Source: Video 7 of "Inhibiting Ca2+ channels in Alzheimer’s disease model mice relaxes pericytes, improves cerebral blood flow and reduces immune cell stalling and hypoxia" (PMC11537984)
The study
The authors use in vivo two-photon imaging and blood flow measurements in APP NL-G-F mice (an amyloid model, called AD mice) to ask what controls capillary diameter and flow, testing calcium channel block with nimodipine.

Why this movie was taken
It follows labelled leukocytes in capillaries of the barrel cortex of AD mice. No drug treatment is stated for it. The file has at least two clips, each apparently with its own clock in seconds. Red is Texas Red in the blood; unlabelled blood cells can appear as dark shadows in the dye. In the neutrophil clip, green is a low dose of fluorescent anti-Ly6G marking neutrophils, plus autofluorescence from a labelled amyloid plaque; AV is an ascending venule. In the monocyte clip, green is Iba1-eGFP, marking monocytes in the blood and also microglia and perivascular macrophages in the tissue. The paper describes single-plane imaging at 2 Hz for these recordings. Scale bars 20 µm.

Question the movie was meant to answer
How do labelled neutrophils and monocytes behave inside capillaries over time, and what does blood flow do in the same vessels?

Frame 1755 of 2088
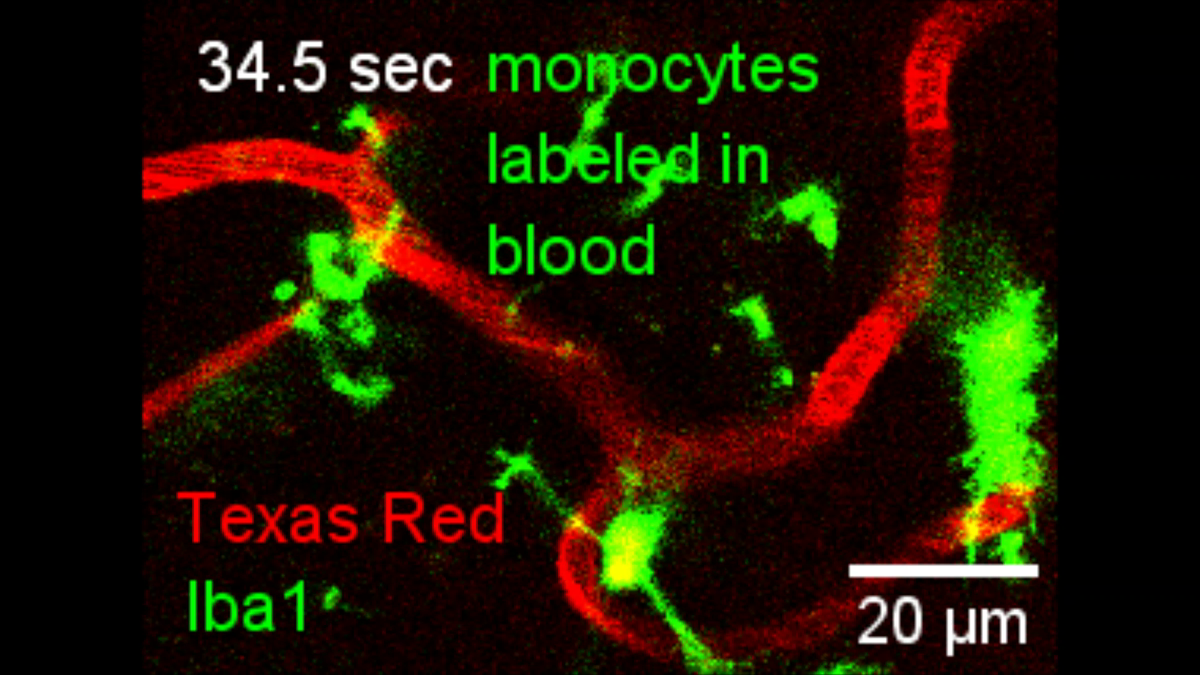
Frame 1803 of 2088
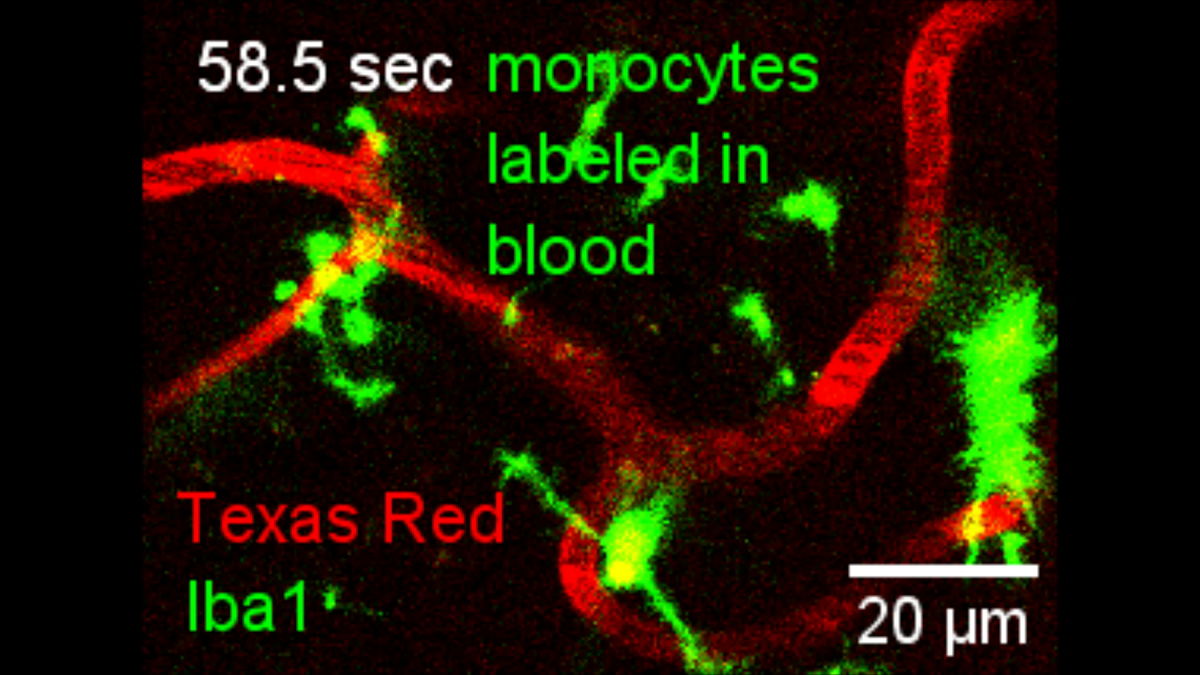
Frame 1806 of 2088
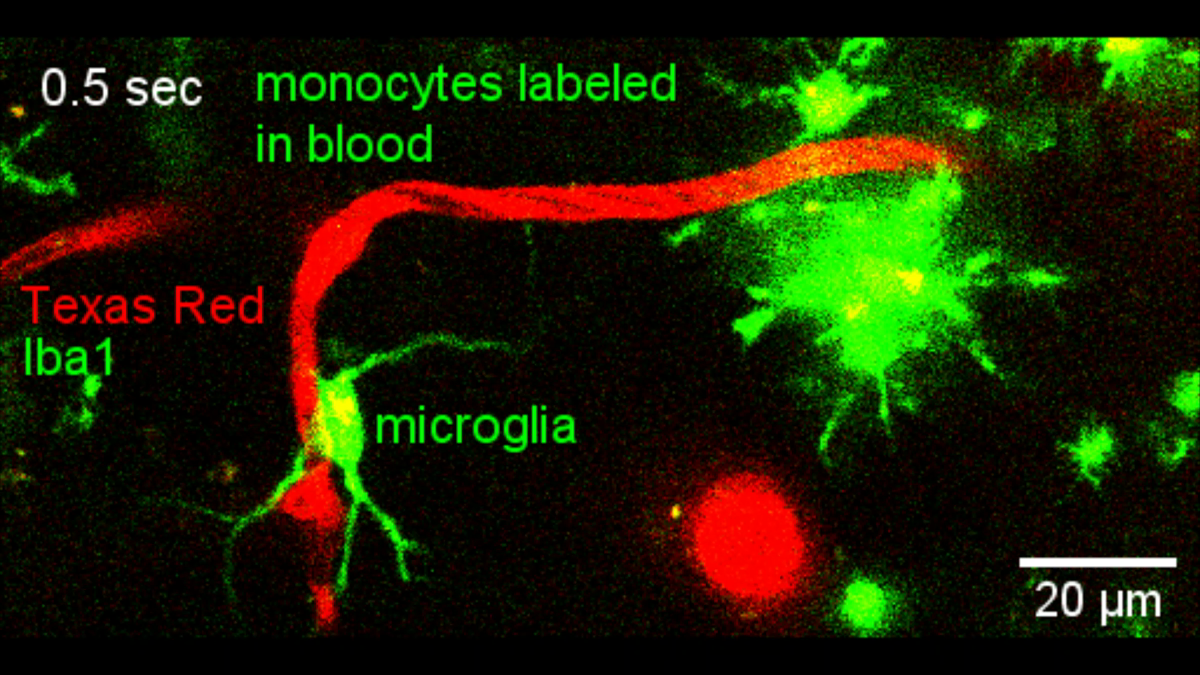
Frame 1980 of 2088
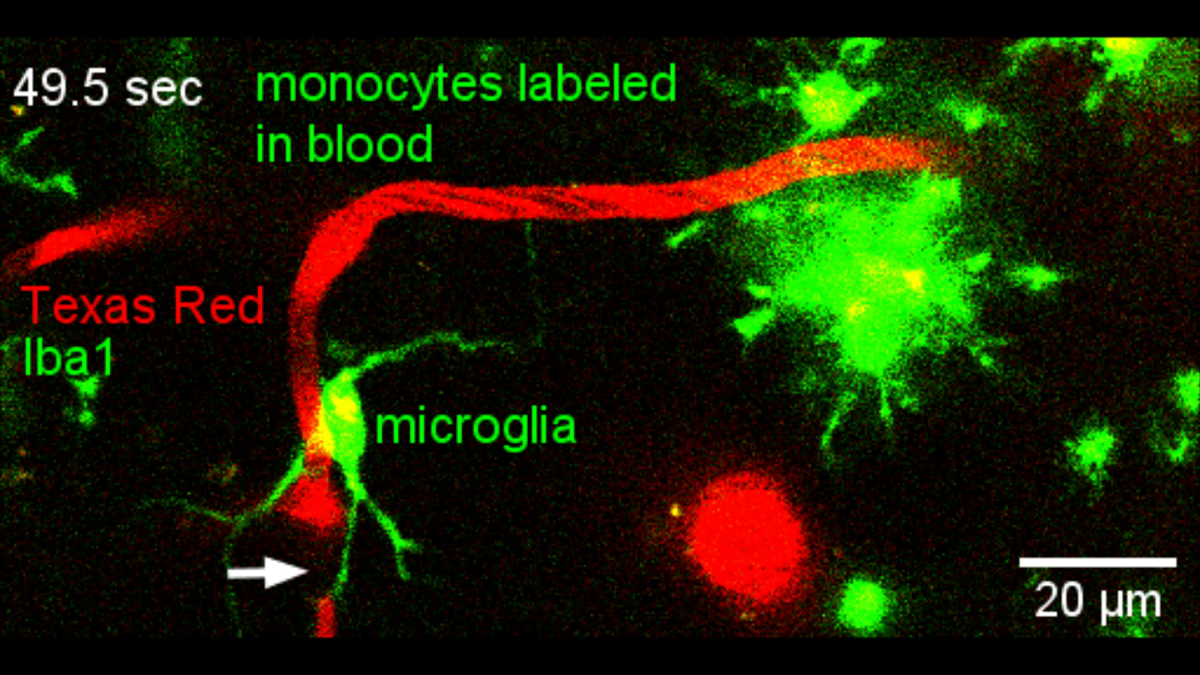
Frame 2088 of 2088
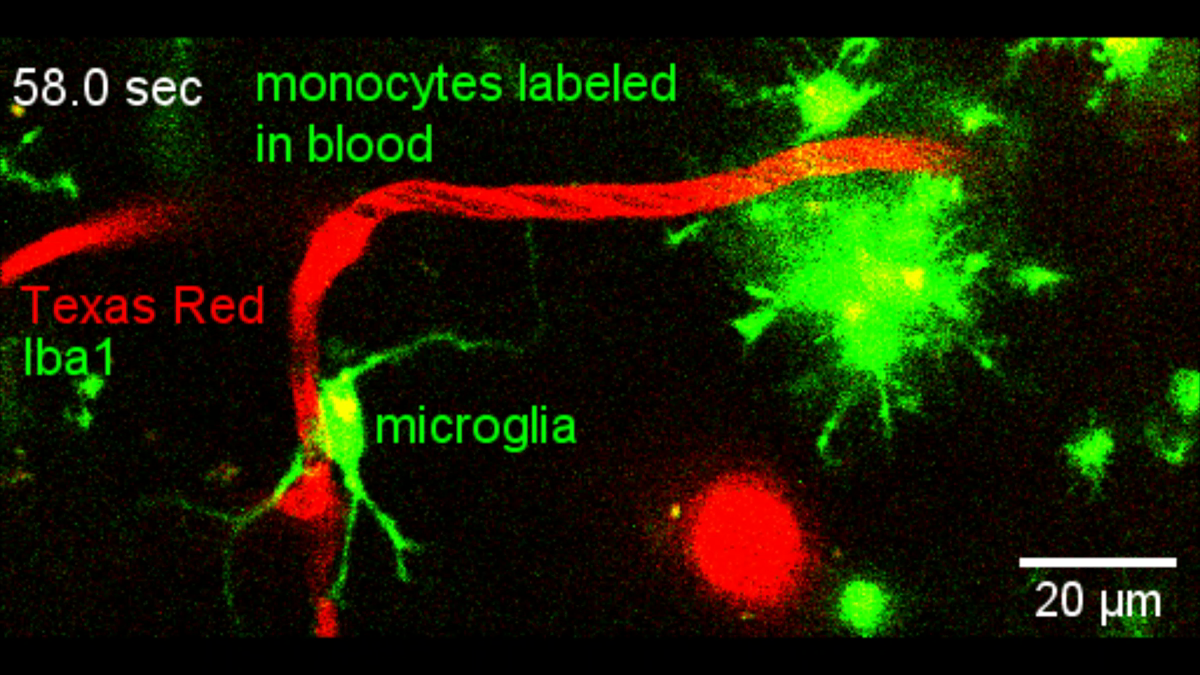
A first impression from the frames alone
A complete short stall is caught: plug arrives, creeps slowly, accelerates and is released. Seen: the limb is full of dye at 14.5 s. From 47.0 s a gap without visible eGFP separates dye on its two sides. The notes measured creep of about 0.5 µm/s, then faster slip after 50.0 s, and plasma entering the gap by 52.0 s. Inference: slow yielding followed by sliding fits one body deforming under pressure and then slipping free. A flow pause caused elsewhere should not need a persistent, moving gap. Such few-second stalls would be missed or miscounted by slow volume scans.

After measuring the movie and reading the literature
Unlabelled plug creeps, then slips, in capillary
In one stall in one Alzheimer's-model mouse capillary, a dark unlabelled plug sat for about five seconds just below a branch point, crept forward, then moved off faster while blood kept moving in the connected vessel; what the plug was made of is not known.

One stall, in one capillary limb, was examined. It is real: dye fills the limb at 46.5 s, and at 47.0 s a dark gap separates dye at the junction from dye below. The authors replay the next images slowly, so the long run of file frames is eleven raw images.

The lower edge of the gap moved forward in 9 of 9 steps, at 0.56 µm/s until 50.0 s and 1.8 µm/s afterwards. A broken line with a break at 50.3 s beats a smooth quadratic, though few points follow the break. The upper edge stayed at the junction mouth until after 50.5 s, then followed, and plasma entered behind it. Drift and focus are excluded, and no eGFP lies in the gap.

The first reader explained this as one body deforming and slipping free. The key test did not pass. A single body should keep its volume while it lengthens; estimated volume instead rose by 1.3-1.5 fL/s, significantly at 2 of 3 thresholds, while a threshold-free estimate showed no trend. The upper edge also coincides with the mouth of the limb, where ordinary gaps end too, so the true rear may be hidden. One cell joined by another is as consistent as one elongating cell.

What survives is narrower. The plug first rested where the limb narrows from about 2.9 to 2.2 µm, and its visible volume, about 42-51 fL, is that of roughly one mouse red cell (established knowledge), far below the Video 9 neutrophil. Cells in the connected upper limb kept moving, so the stoppage was local to this branch. A slow drift caused by stagnation elsewhere is less likely but not excluded, contrary to the first reader. Cell type and cause of arrest are untested.

The event was not a clean interruption of steady flow: only 8 of 24 earlier samples were dye-filled, the limb was dark at 54 and 56 s, and a similar gap returned at 58 s.

Creep then acceleration recurs in 1 of 3 other movies, with a labelled neutrophil; lengthening does not (0 of 1). Two other blocks stayed essentially static.

The source shows this vessel as a 'Monocyte (-) block' and suggests red cells for such blocks, without kinetics (Extended Data Fig. 7). Brief stalls missed by slow imaging are published (PMC10495839). Only the edge motion of this single label-negative stall is left as new, and it is modest.

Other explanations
1. Two or a few packed RBCs, or one stalled RBC joined by dark material at the mouth: about 30% (raised). For: volume rises and rear edge is fixed. Against: no dye line between cells; threshold-free volume shows no trend.
2. Flow pause from elsewhere, gap carried passively: about 15%. The first reader said this should not need a persistent moving gap; that is too strong, since a nearly stagnant branch would also carry a slowly moving cell. For: limb is intermittently dark. Against: arrest at the taper; connected upper limb still flows.
3. Unlabelled leukocyte: about 5%; too small unless largely hidden in the junction or out of plane. Neutrophils were not labelled in this clip.
4. Platelet aggregate: about 5%; not labelled.
5. Separate cells passing between images: under 2% (9 of 9 ordered small steps).
6. Focus shift or drift: under 1%.

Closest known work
Nearest opened: PMC10495839 (passages). Bessel two-photon; most stalls last under 8 s and slower methods miss them. Same: brief stalls and the slow-scan point made by the first reader. Different: defines stalls by stationary RBC shadows; no plug creep in the passages read. What is left as new: the edge kinetics of one label-negative stall.
PMC11537984 (source, passages and figures opened): same vessel and block, no kinetics.
PMC5747476 (passages): RBCs squeeze through and transiently occlude narrow vessels; embryonic zebrafish trunk and model, not brain.
PMC12340613 (passages): brief stalls drop oxygen; no plug mechanics.
PMC13334891 (review passages): RBCs as one cause of stalls, including RBC-dominated plugs in a type 1 diabetes model.
PMC13351919, PMC9680457 (search openings only): RBC lingering at bifurcations.
PMC6501506, PMC6508667: tried, not in the open collection, so prior description there is not excluded.

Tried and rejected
Focus or drift artefact. Splicing within the event: holds are the authors' slow motion. Raw images between 2 s samples: not available. eGFP monocyte in the gap: none at gain 4. Whole-field flow pause: upper limb keeps changing. My own earlier claim that constant volume fits better than constant length: withdrawn as evidence for one body, because a fixed-rear null also gives lower scatter in volume than in length (0.10-0.11 versus 0.14-0.16) and volume trends upward.

